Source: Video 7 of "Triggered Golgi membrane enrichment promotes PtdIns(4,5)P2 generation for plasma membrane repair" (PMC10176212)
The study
The authors puncture the large syncytial epidermal cell hyp7 of living young adult C. elegans with a microinjection needle, film the damaged area, and ask how membrane phosphoinositide lipids behave during plasma membrane repair and where they come from.

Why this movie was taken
It is part of the basic description of two lipid markers in the same wounded cell. The worms (Pcol-19-PH::GFP; Pcol-19-mKate2::P4M) express both markers in the epidermis and carry no other stated treatment. PH::GFP, the PH domain of PLC-δ1, labels PtdIns(4,5)P2; mKate2::P4M, from Legionella SidM, labels PtdIns4P, its precursor. The caption does not state the display colours; green is presumably PH::GFP and red mKate2::P4M, with yellow where both signals are present. One merged panel, single confocal plane, one image every 60 s for about 60 min; the printed clock runs from 00:00:00 to 00:59:00. Filming is after wounding, but the delay between the puncture and clock zero is not given. Scale bar 10 µm.

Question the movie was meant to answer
After a needle wound, where is each of the two lipid markers over the next hour, and how does each signal change or move, if at all?

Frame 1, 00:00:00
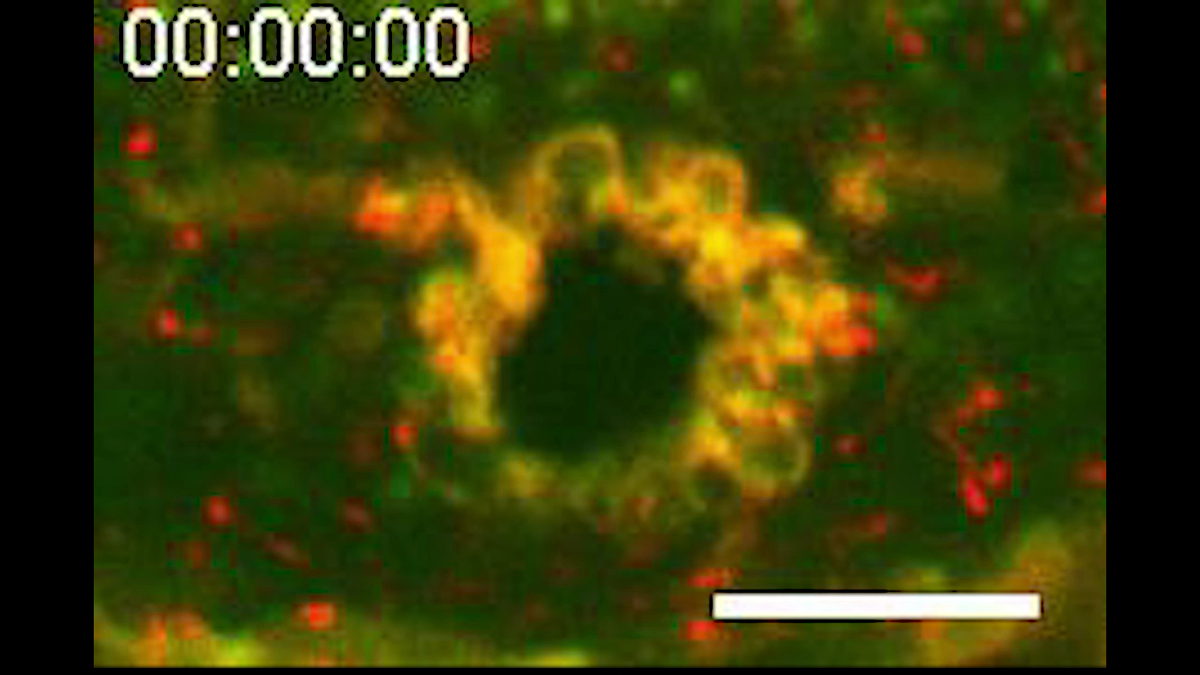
The system is hyp7, the worm's large syncytial epidermis: a thin sheet of shared cytoplasm under the cuticle, so a puncture threatens many nuclei at once. In animal cells generally, PtdIns(4,5)P2 sits mainly in the plasma membrane, where it anchors actin regulators and exocytic machinery. Its precursor PtdIns4P occupies Golgi, endosomes and plasma membrane, and PIP5-kinases convert one to the other. Membrane repair needs calcium-triggered membrane delivery and cytoskeletal assembly, so the movie asks where both lipids go around the wound.

Hyp7 has already responded by clock zero. A gap about 6–7 µm across, nearly empty of both markers, is edged by membrane rich in PH::GFP and P4M together, thick and clumped along most of the rim but weak along one arc. Ring-shaped profiles 2–3 µm wide carry both markers on their outlines, probably large vesicles or infolded membrane cut in section. Farther away, P4M alone marks scattered puncta, probably Golgi or endosomes. PH::GFP is dim there with only a few faint spots, whereas the same reporter forms many bright puncta in an unwounded hyp7.

The overlap could mean local lipid synthesis, delivered vesicles, or simply piled-up membrane, which would brighten both probes. Without a pre-wound frame, I cannot say how much accumulated. In another wound of this strain PH::GFP was nearly absent at first and took about 20 minutes to line the edge, so clock zero is probably well after the puncture. One plane cannot show whether the gap is still open or already sealed.

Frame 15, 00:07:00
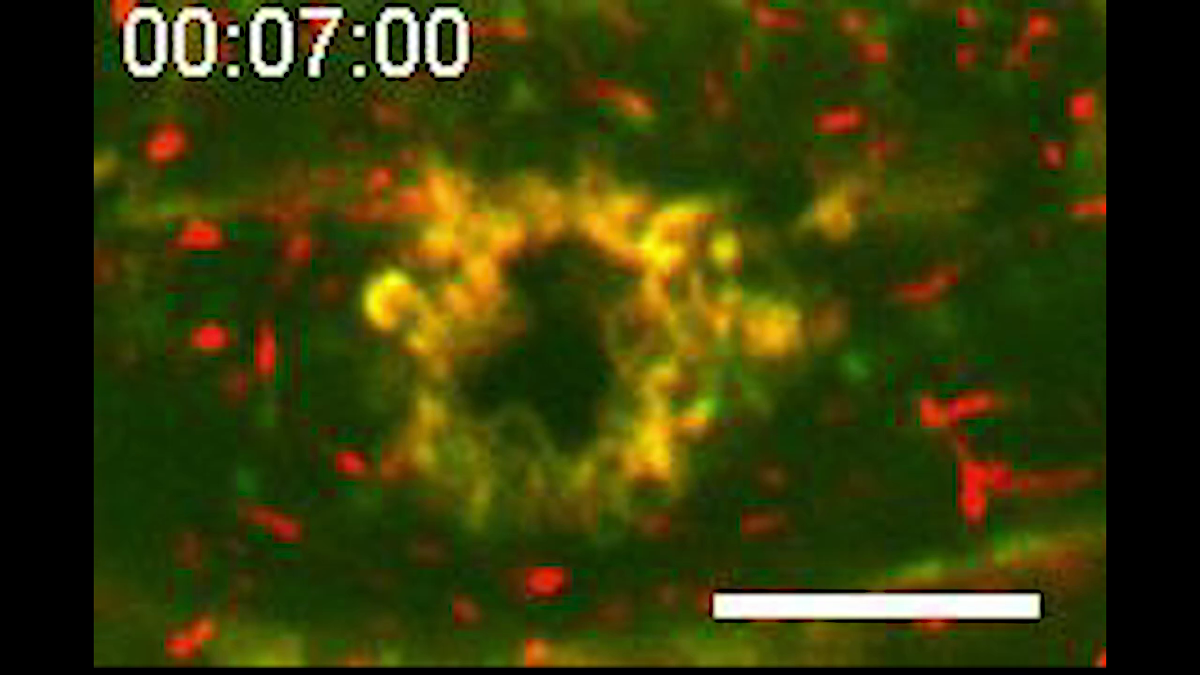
Hyp7 is bringing lipid-rich membrane into the gap, and the rim is being remodelled as it does so. The clear area loses about 40% and narrows from about 6.5 to 4.7 µm across, mostly in the first three minutes, but shortens little along its other axis, so this is not a uniform purse-string. Faint, thin-walled profiles carrying both markers bulge in from one flank, then from the weak arc by five minutes. They probably are vesicles or membrane folds filling the defect; actin could be pushing them, but it is unlabelled.

The large rings on the outer rim lose their clear lumens and merge into finer, clumped membrane, consistent with collapse, fusion or tilting out of plane. PH::GFP and P4M still overlap there, so neither lipid has visibly replaced the other.

Away from the wound, P4M puncta become modestly brighter and more elongated, some tubular, without matching PH::GFP. The same marker's puncta brighten at least as much over ten minutes of imaging in an unwounded hyp7, so this is not good evidence of a wound response; puncta coming into the focal plane would explain it.

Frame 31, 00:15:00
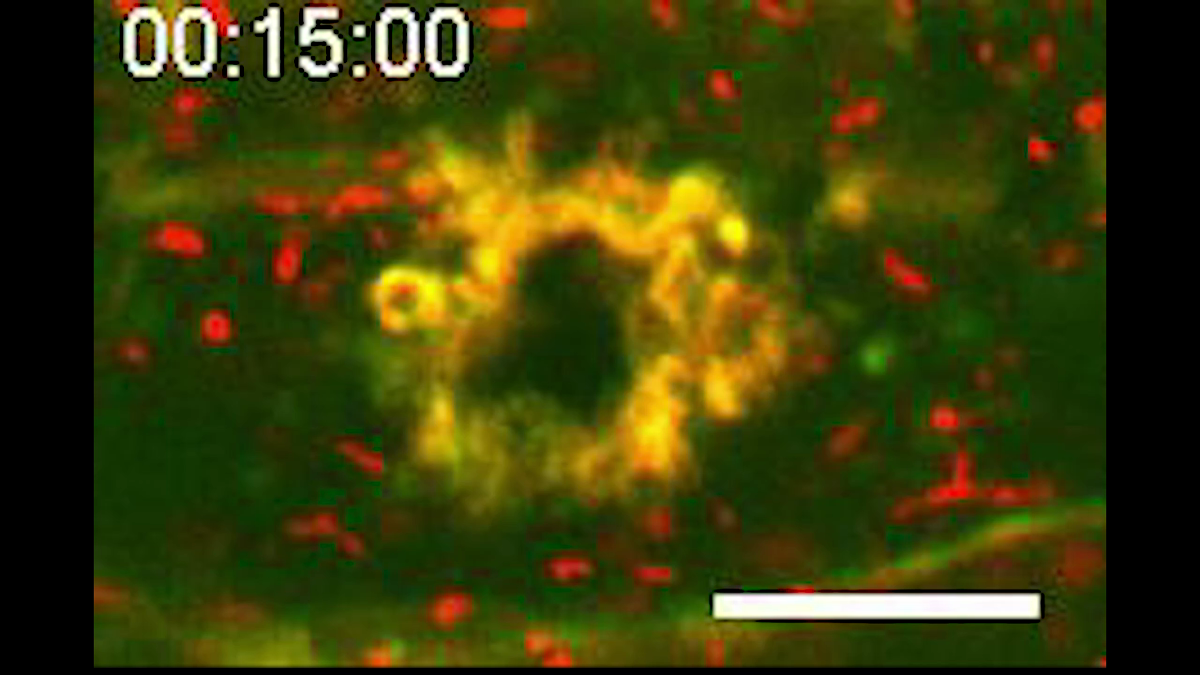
Hyp7 has slowed closure and is now consolidating membrane around the gap. The clear area stays 4.5–5 µm across and shortens only from about 6.5 to 5.5 µm, chiefly because the weak arc fills in: its thin, arched profiles give way by 15 minutes to finer, denser membrane carrying both markers. Elsewhere, the clumped inner edge becomes a smoother, nearly continuous band from about 11 minutes. Vesicle fusion or compaction could explain this, perhaps with actin bracing the edge, though neither is shown.

Rim compartments are still being remodelled, so the earlier loss of lumens was not a one-way collapse: one flank's crescent opens into a ring that persists with P4M signal inside, and larger ring-like profiles appear on the opposite side. They may be swollen endosomes or folded plasma membrane.

PH::GFP and P4M remain together at the rim. Just beyond one flank, however, a round body about 1.4 µm wide becomes distinct by 12–13 minutes with PH::GFP but little P4M, so some PtdIns(4,5)P2 membrane, perhaps an internalised piece or a fold of plasma membrane, lies near the wound without the precursor. Distant P4M puncta shift and change shape but stay largely PH::GFP-free, without visibly streaming toward the wound.

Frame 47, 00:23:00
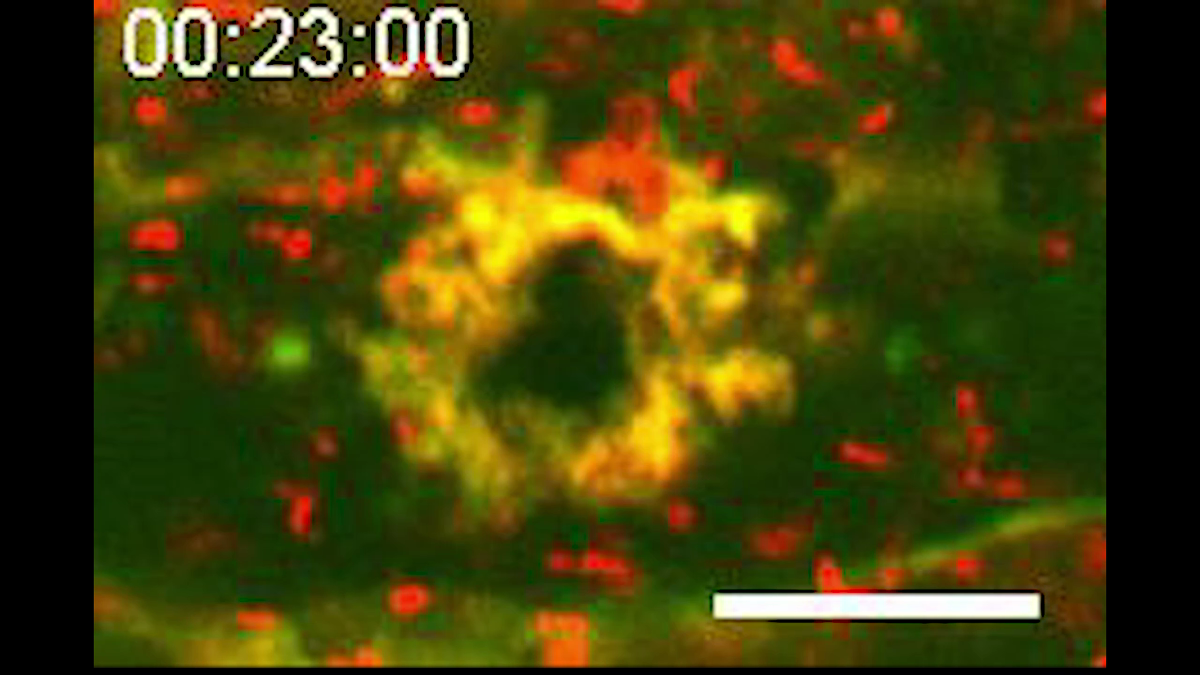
Hyp7 now begins to separate the two lipids at the wound, while closure has nearly stalled: the clear area stays about 4.5–5 µm in both directions. Just outside one stretch of rim, a P4M-rich patch appears by 16–17 minutes, then spreads after 19 minutes from under 2 to about 7 µm² with a small lumen; its P4M level hardly changes while its PH::GFP falls. The adjoining inner band stays narrow and brightens in PH::GFP, but its P4M is at the display ceiling, so its share is unknown. Beyond the rim the opposite occurs: the PH::GFP body persists on one flank, and a second, low in P4M relative to PH::GFP, appears near the other from 18 minutes and brightens to 23.

Piled-up membrane alone cannot explain these opposite departures. PtdIns4P organelles may be docking and clustering in the patch, or internalised membrane may be losing PtdIns(4,5)P2 to a 5-phosphatase; no stream of puncta visibly feeds it, though they could arrive from another plane.

Elsewhere, rim membrane keeps turning over. The persistent dual-marker ring blurs into a clump by 23 minutes, and a compact mass on the opposite flank brightens at 20–21 minutes, then loosens into lobes.

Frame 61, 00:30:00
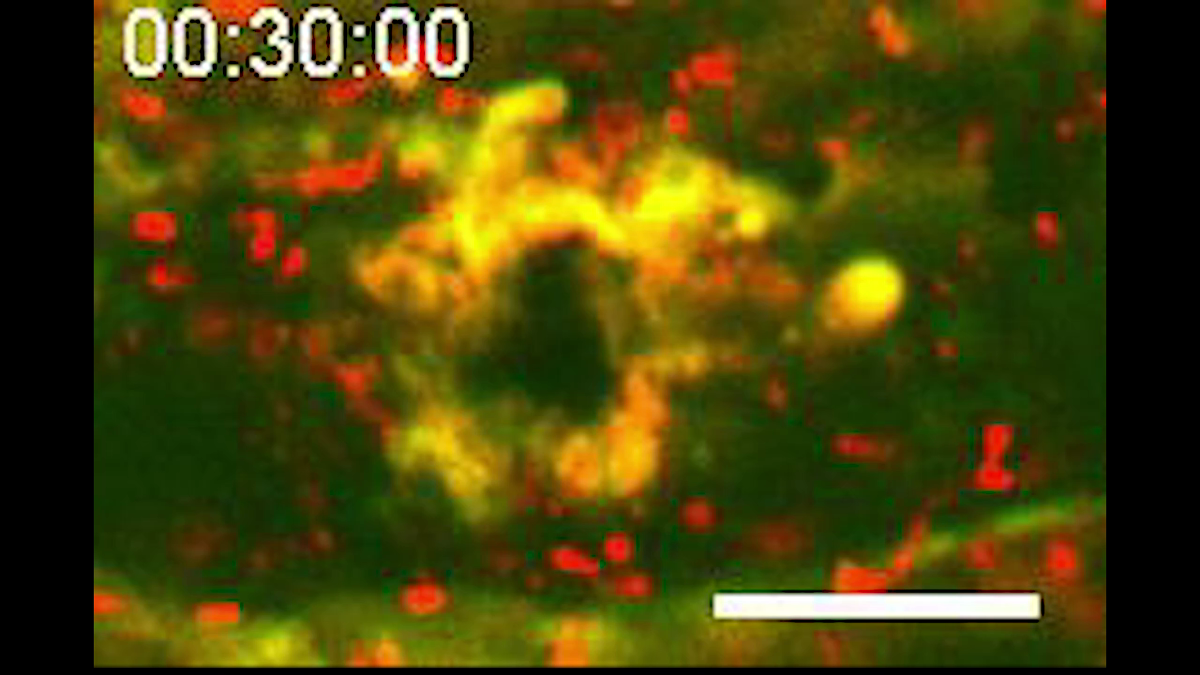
Hyp7 is redistributing repair membrane outward, while the gap barely shrinks (about 4–4.5 by 5 µm). The P4M-rich patch proves transient: it shrinks from about 7 to 3 µm² between 23 and 28 minutes and breaks into small P4M-rich spots, some still there at 30, without visibly turning PH::GFP-positive. It may have dispersed, fused with the rim or left the plane, so I cannot call it a PtdIns(4,5)P2 source.

Past one flank, a faint smear at 24–25 minutes becomes a compact body about 2 µm across, drifts outward and brightens in both markers until both are near the display ceiling by 29–30 minutes. Its two signals keep the same relation as ordinary rim membrane throughout; P4M simply reaches the ceiling first. This is therefore membrane gathering or compacting, or moving into the plane, not evidence that PtdIns4P was converted in place. On the other flank, the PH::GFP-rich body fades by 28 minutes while rim membrane beside it brightens strongly in both markers at 25–27, but no merging is visible.

A dual-marker finger also extends outward 3–4 µm from the bright rim, mostly after 27 minutes, probably a membrane tubule or fold. The opposite side and both flanks thin into separate lobes, so the rim is less continuous, perhaps because membrane is being removed there.

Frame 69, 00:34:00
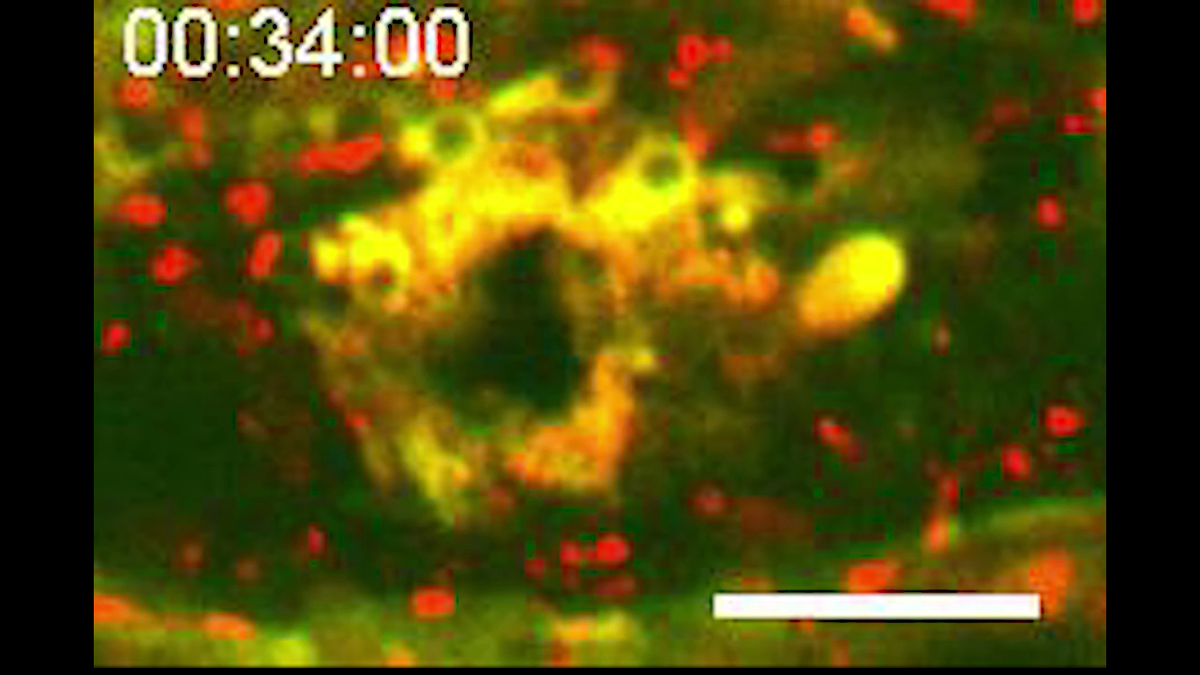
Hyp7 is rebuilding its outer repair membrane into vesicle-like compartments while the gap itself barely changes, at about 4.5 by 5 µm. Around the brightest stretch of rim, round profiles 1.5–2 µm across with clear lumens become distinct, one by 32 minutes and another at 33–34. Their thin outlines lean toward PH::GFP, so they are probably plasma-membrane-derived vacuoles or infolded membrane rather than the PtdIns4P organelles scattered elsewhere, though tubules cut in cross-section would look the same.

One flank cluster shifts from P4M-leaning to strong in both markers between 31 and 34 minutes. Its P4M excess over ordinary rim membrane shrinks modestly as PH::GFP rises, which would fit some local PtdIns(4,5)P2 synthesis, but denser membrane with P4M nearing the display ceiling explains much of the change. The detached body elongates to over 3 µm, its wound-facing end staying richer in P4M, so its lipid composition may be uneven.

The finger arches over and loses its attachment in this plane as the bright band thickens, while the opposite lobes merge into a P4M-leaning crescent. This regained continuity weakens my suggestion that membrane was being removed from the rim.

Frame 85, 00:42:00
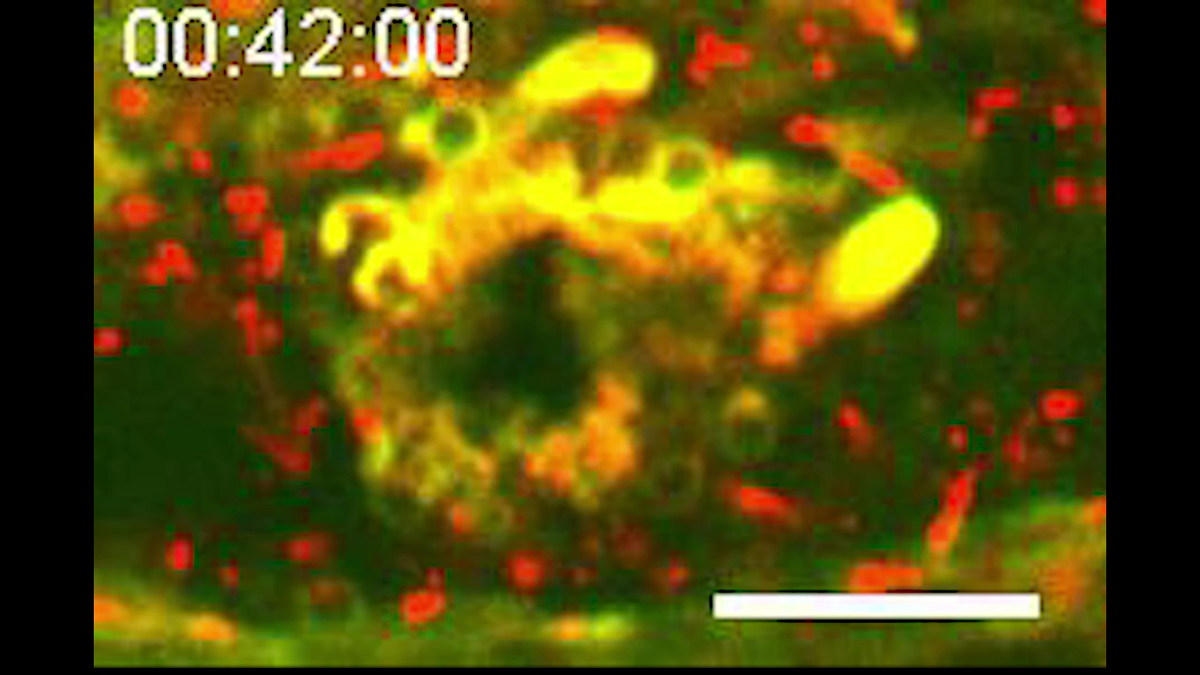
Hyp7 is now concentrating membrane carrying both lipids into large bodies outside the rim, while the gap stays close to 4 by 5 µm. The detached body grows to nearly 5 µm and becomes strong in both markers along most of its length. From 38 minutes a P4M-leaning strand links its wound-facing end to the rim, so "detached" was probably too strong. A P4M tubule also abuts its outer end. These contacts could feed in PtdIns4P membrane for conversion, but no fusion is visible, and display saturation hides the final lipid ratio.

The arched finger and its small ring lose their lumen between 36 and 38 minutes and fill into a second dual-marker body about 4 µm long, with P4M-rich material briefly prominent beneath it. Stacked membrane folds could look equally solid.

Elsewhere, one flank cluster opens into curved, hook-like sheets or tubules, and the opposite rim loosens into a finer meshwork. Faint ring profiles, some PH::GFP-leaning, appear beyond it, suggesting continued vesiculation rather than a settled seal.

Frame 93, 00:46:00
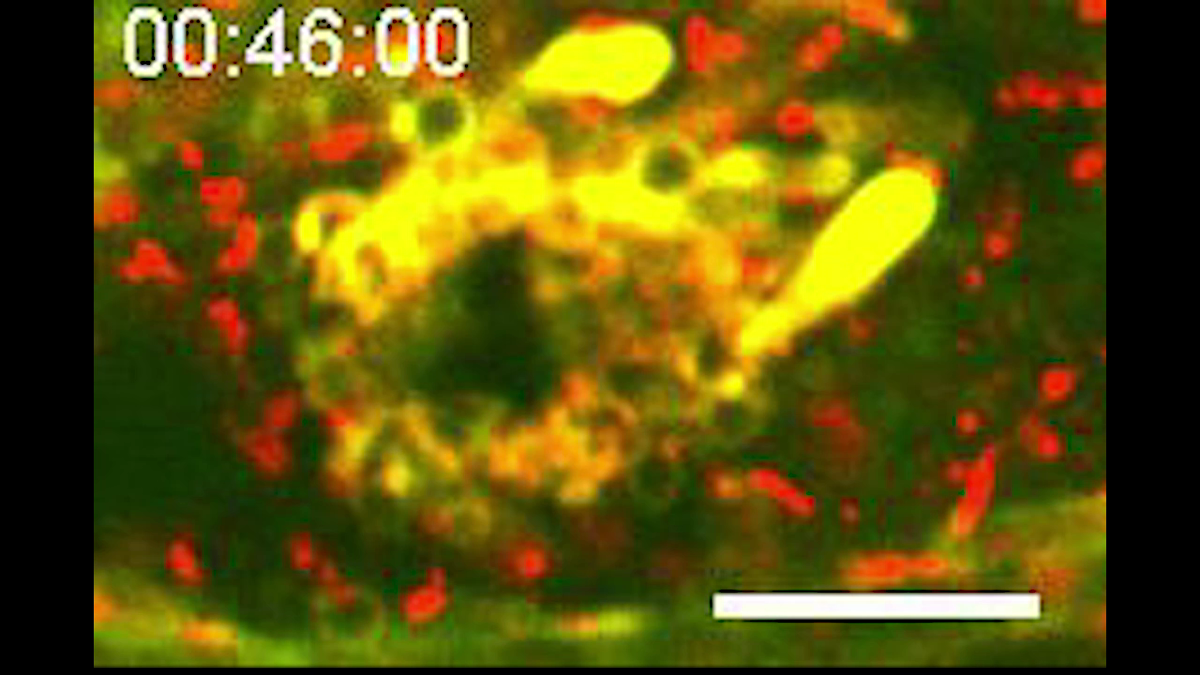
Hyp7 extends the dual-marker state along the strand joining the large flank body to the rim, while the gap stays roughly 4 by 5 µm. The strand, richer in P4M than ordinary rim membrane at 42 minutes, gains PH::GFP from 43 minutes, most clearly near its wound-facing tip by 44, then along its length by 46, so body and strand become one tapered compartment about 8 µm long. P4M was already bright there before PH::GFP arrived, so this is the clearest case in this wound of one lipid marker preceding the other. It fits PtdIns(4,5)P2 made on PtdIns4P membrane, but dual-marker membrane flowing in from either end, or a focal change, could look the same, and saturation hides the final ratio. The P4M tubule at the outer end shrinks to a small cap by 44 minutes; it may have fused, but could simply have left the plane.

Between strand and gap, P4M-leaning meshwork fills a dimmer area, and small ring profiles beside the strand's tip now bridge toward the opposite rim. The hook-like cluster compacts into a broader bright band, most clearly in the last minute, with one hook nearly closed into a ring. Distant P4M puncta remain largely PH::GFP-free, so the overlap stays local to the wound.

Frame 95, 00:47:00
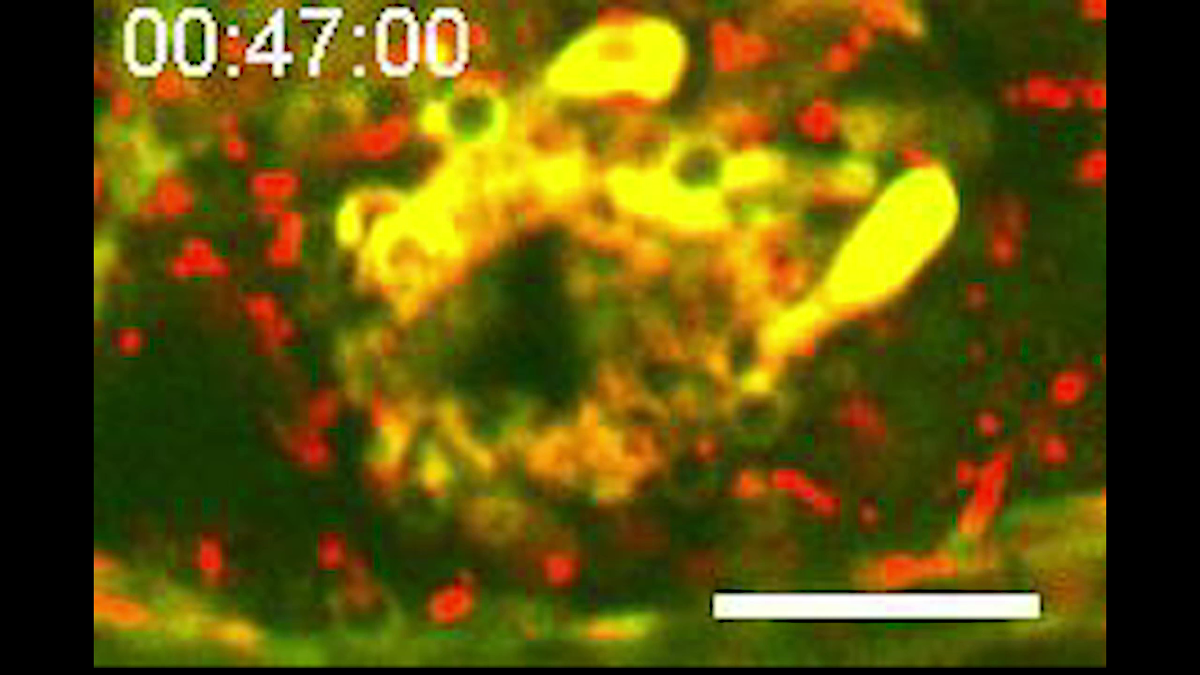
Hyp7 shows little new repair in this minute. Instead, the tissue shifts and is slightly compressed along one axis: P4M puncta on one side move about 1.3 µm, the rim about 1.1 µm, and puncta on the far side only about 0.3–0.8 µm. Part of this reverses a rim shift of about 0.7 µm the other way in the minute before, so body-wall muscle contraction or a slight move of the worm probably causes it. Because puncta and rim move together, the shift is not evidence that PtdIns4P organelles are being recruited to the wound. The gap's slight narrowing, to just over 4 µm, fits the same compression and is not clear closure.

The large dual-marker bodies persist. The one beyond the bright rim becomes shorter and rounder and shows a small P4M-leaning interior patch, perhaps an enclosed compartment or a different slice through folded membrane. The strand of the tapered flank body stays strong in both markers, so its PH::GFP gain has lasted. Distant puncta remain largely PH::GFP-free.

